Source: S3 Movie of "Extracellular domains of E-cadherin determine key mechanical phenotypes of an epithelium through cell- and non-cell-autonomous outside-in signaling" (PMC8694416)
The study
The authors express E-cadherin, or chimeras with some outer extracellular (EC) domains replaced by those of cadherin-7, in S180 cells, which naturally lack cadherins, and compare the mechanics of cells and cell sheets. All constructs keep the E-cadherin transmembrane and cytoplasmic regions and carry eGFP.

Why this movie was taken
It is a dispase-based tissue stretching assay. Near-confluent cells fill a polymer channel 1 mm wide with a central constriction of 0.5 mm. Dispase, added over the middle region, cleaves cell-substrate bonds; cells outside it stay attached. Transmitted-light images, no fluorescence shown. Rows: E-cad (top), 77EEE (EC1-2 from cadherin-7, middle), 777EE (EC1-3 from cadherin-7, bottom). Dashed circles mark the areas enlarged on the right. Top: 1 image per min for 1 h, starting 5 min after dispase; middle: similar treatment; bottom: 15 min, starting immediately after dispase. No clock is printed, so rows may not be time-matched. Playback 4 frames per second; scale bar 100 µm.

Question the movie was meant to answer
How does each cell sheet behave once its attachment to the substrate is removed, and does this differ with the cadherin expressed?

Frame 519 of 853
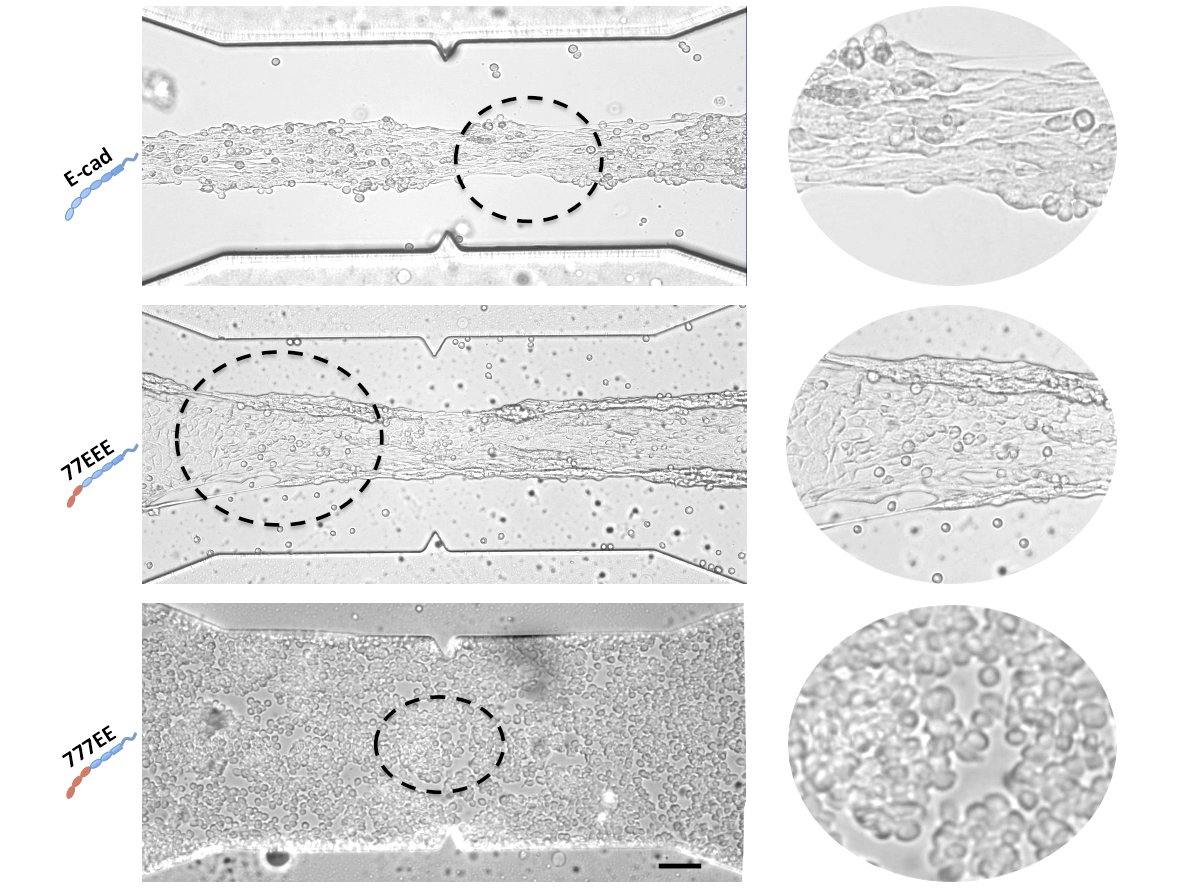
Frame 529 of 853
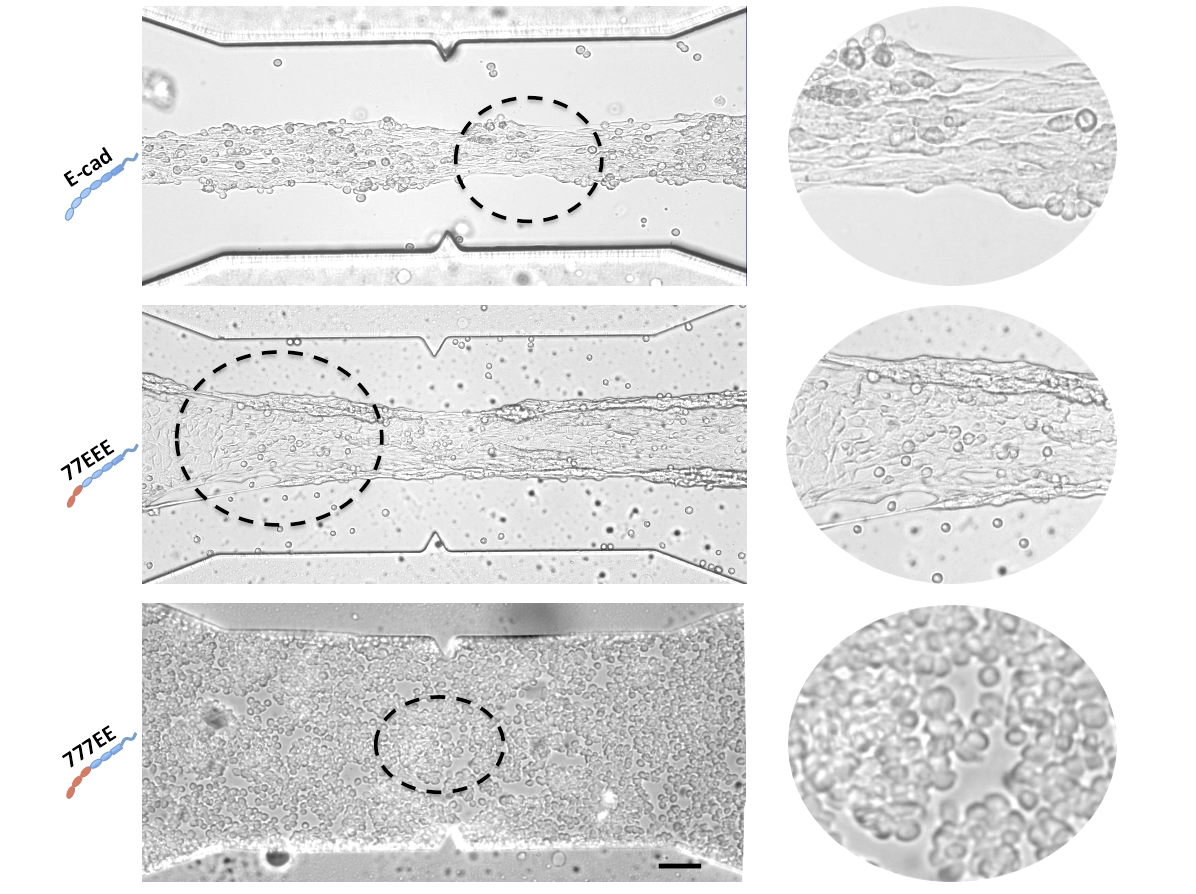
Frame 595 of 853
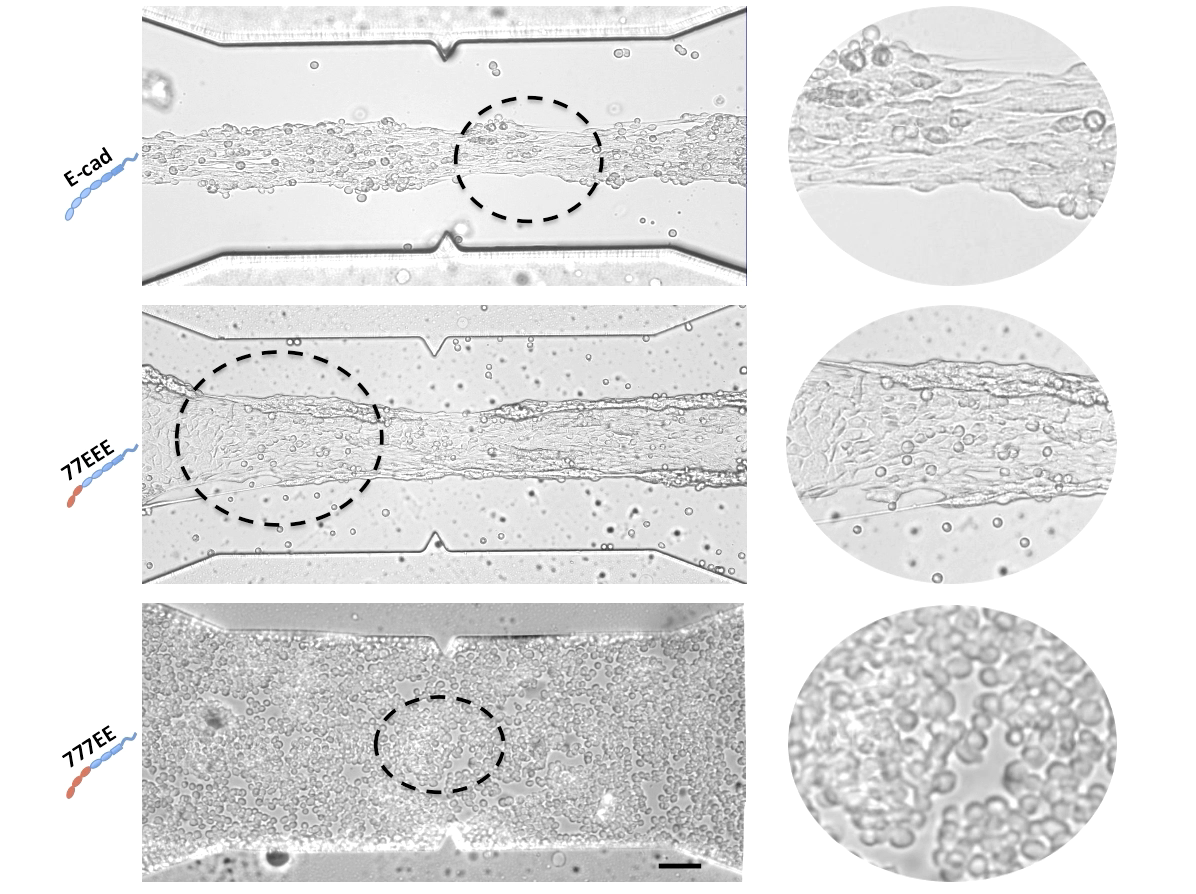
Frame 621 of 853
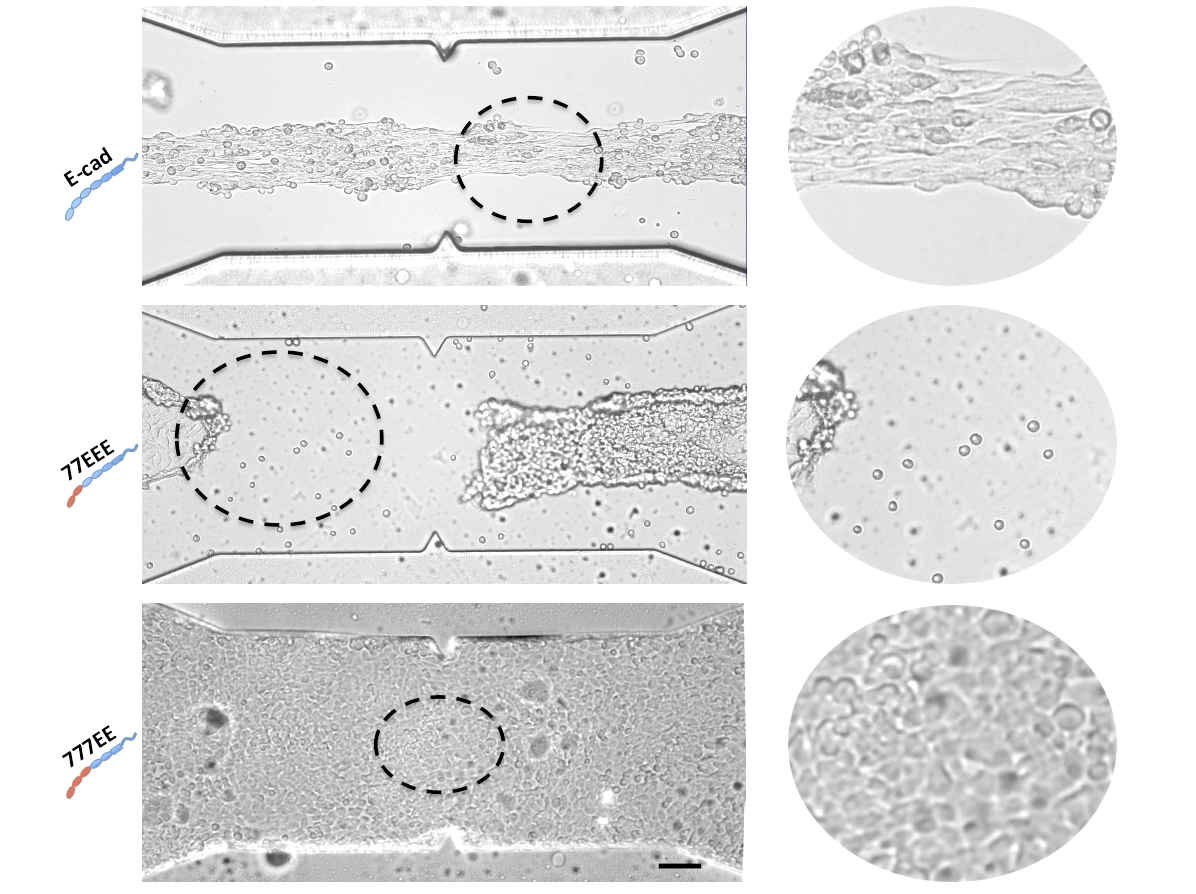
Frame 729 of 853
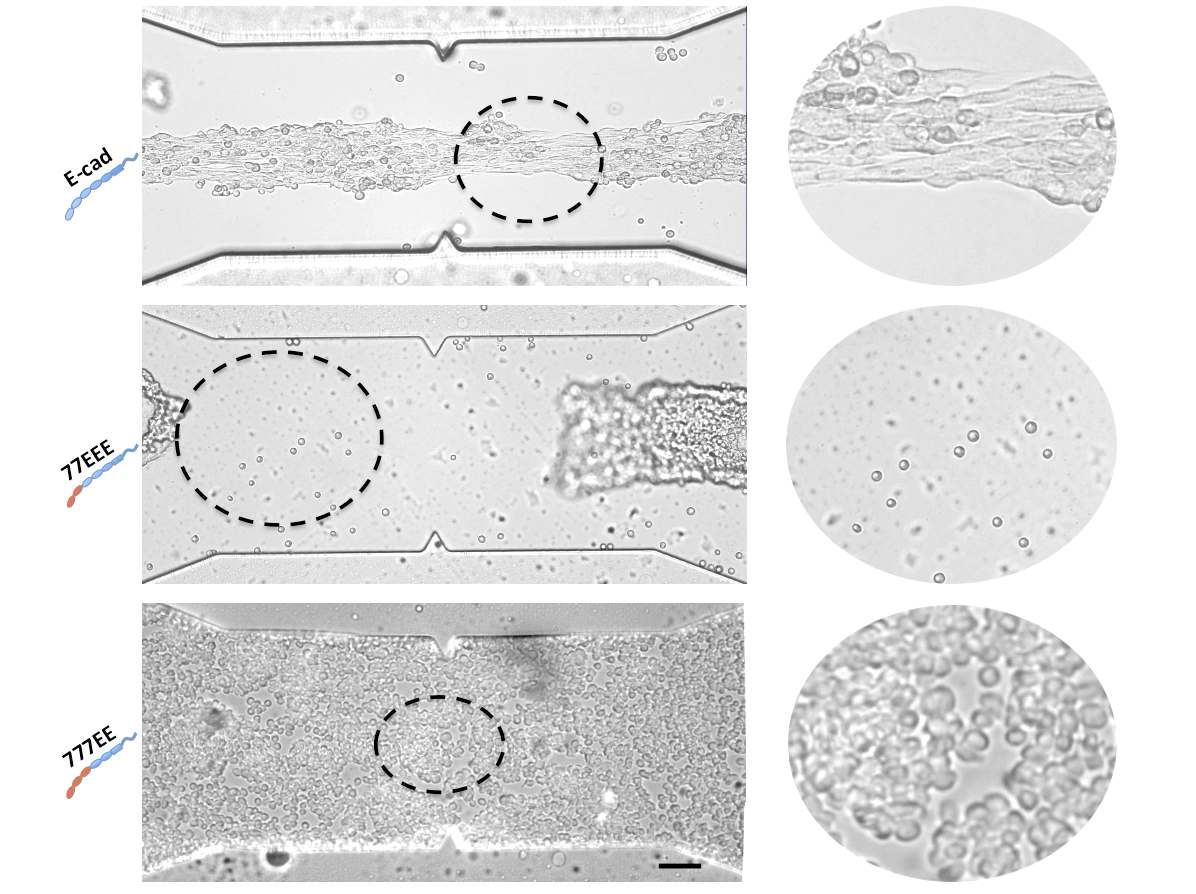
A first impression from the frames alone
Cell shape switches with local load during the tear. Frames: at 608 the freed flap is already a coarse mass of rounded cells, while tissue still connected to the upper cord stays smooth and drawn out, with lines running obliquely toward the surviving bridge. By 621, after complete rupture, the whole stump has the coarse, rounded texture. The partly torn sheet therefore acts as its own control. Inference: the flat, elongated shape was held by tension and is lost within about one image of unloading, and the load is rerouted through the remaining ligament. Thickening or folding of the recoiled flap could give part of the texture.

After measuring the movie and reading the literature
Torn cell sheet turns lumpy where freed
In the one tear filmed, the freed flap of a stretched cell sheet became a coarse, lumpy mass within about one image (a minute) while the part still bridging the gap stayed smooth, and most of the right-hand piece turned lumpy one image later when the bridge snapped.

What is missing comes first: no movie here resolves cells in 3D, measures force or blocks myosin, and there is one 77EEE tear. Cell rounding and tension as its cause are therefore untested.

The picture itself is right (1 of 1 tear). The half-torn sheet is one image, followed by full rupture in the next, nominally a minute later. In the freed flap texture SD rises from 27.5 to 42.1, beyond every intact mid-sheet window (maximum 34.7), while the bridge stays at 27.0 to 26.2. The flap grades from smooth near the bridge to coarse at its free corner, and lines beside the tear turn toward the bridge. Background sharpness is constant. One image later most of the right stump is as coarse as the flap had been.

Several measurements limit the claim. The bridge's alignment did not rise but fell slightly, 0.42 to 0.34, although the connected right sheet became more aligned, 0.31 to 0.48, and also somewhat coarser. Edge cords were coarse before anything was cut, so coarse texture does not by itself mean unloaded. The left interior stayed flat after the cut, with only its rim changing; I infer that it was still stuck to the glass. The right tip then left focus, which means lifting, thickening or curling.

The other dispase movies are mixed. In EE7EE one lobe whose left connection thinned to a tether doubled in texture, 18.4 to 37.5, beside a bridge at 14.3 to 19.0, but a strip not visibly freed also coarsened, 18.6 to 36.8. K14E never tears and shows only a slow rise. E-cad could be judged only by eye.

The best explanation is retraction and thickening of a detached sheet after its anchorage is cut (0.8). Round-looking grains suggest that cells also shorten and round, but folding could give much of the texture, so I put that at 0.5. Elastic recoil and active contraction cannot be separated at one image per minute; a slower retraction of about 260 µm follows.

The paper prints this state in Fig 5e and says the halves stay cohesive on tension relief, without discussing flap versus bridge in the passages read. The nearest known result is the change from elongated to rounded, thicker tissue in released stem-cell sheets (PMC8046983); dispase-lifted sheets also shrink at once, less so with blebbistatin. What is left as new is only that both textures coexist in one sheet in one image. It is a neat internal comparison of a familiar effect.

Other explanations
1) Folding, curling or stacking with cells still elongated. FOR: tip defocus after rupture; edge cords that look rolled are coarse without being cut. AGAINST: fine isotropic grain without fold lines; visibly round cells in EE7EE clumps. About 0.4 as the main source of texture; not excluded.
2) Active actomyosin contraction or rounding rather than elastic recoil. FOR: later retraction takes minutes; detachment rounding in HeLa needs ROCK. AGAINST: the main change fits within one image, but 1-min sampling cannot exclude fast contraction. Cannot tell.
3) Dispase detachment rounds cells regardless of load. FOR: the coarse EE7EE lower-left strip, not visibly freed. AGAINST in 77EEE: neighbouring, similarly treated bridge stays smooth in the same image. About 0.08 as the trigger here; detachment is probably a precondition.
4) Focus, splice or display artefact. AGAINST: background sharpness unchanged; inset agrees; Fig 5e prints the same state. About 0.02.

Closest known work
NEAREST: PMC8046983 (opened, passages): stem-cell sheets released from a thermoresponsive dish contract 2.4-fold in diameter, thicken 8-fold, and cells change from elongated to rounded. Same: release gives shrinkage, thickening and rounding. Differs: whole-sheet release, endpoint images. Left as new: only the coexistence of coarse free flap and smooth bridge in one sheet in one image (1 of 1 tear).
PMC3599259 (opened, passages): dispase-lifted keratinocyte sheets shrink at once to 20-25% of area, 60-70% with blebbistatin. Differs: no loaded bridge.
PMC11525174 (opened, passages): suspended MDCK monolayers stretched to rupture; cracks mostly start at free edges. Differs: passages read do not treat flap shape.
PMC10165398 (opened, passages): single HeLa cells round over about 15 min after partial de-adhesion, ROCK-dependent. Differs: single cells.
PMC7196817 (curling of epithelial monolayers): not readable, so not compared.

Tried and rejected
Boxes crossing the dashed circle gave false SD and were replaced. The E-cad texture boxes are invalid: the rows used lie on the channel wall below the sheet (a check picture), so the E-cad numbers in checks are discarded and E-cad is judged by eye only; it does not tear, but carries many round cells on it. Landmark matching across rupture failed (best r 0.43): no strain or cell-count claim. The first front tracker locked on debris. Grain size by autocorrelation was not decisive. Fixed EE7EE boxes missed the moving lobe and were re-placed by hand. Side finding: a slit along the lower edge, present from at least frame 419 in the region that later opened, fits edge-nucleated cracking but was not tested.

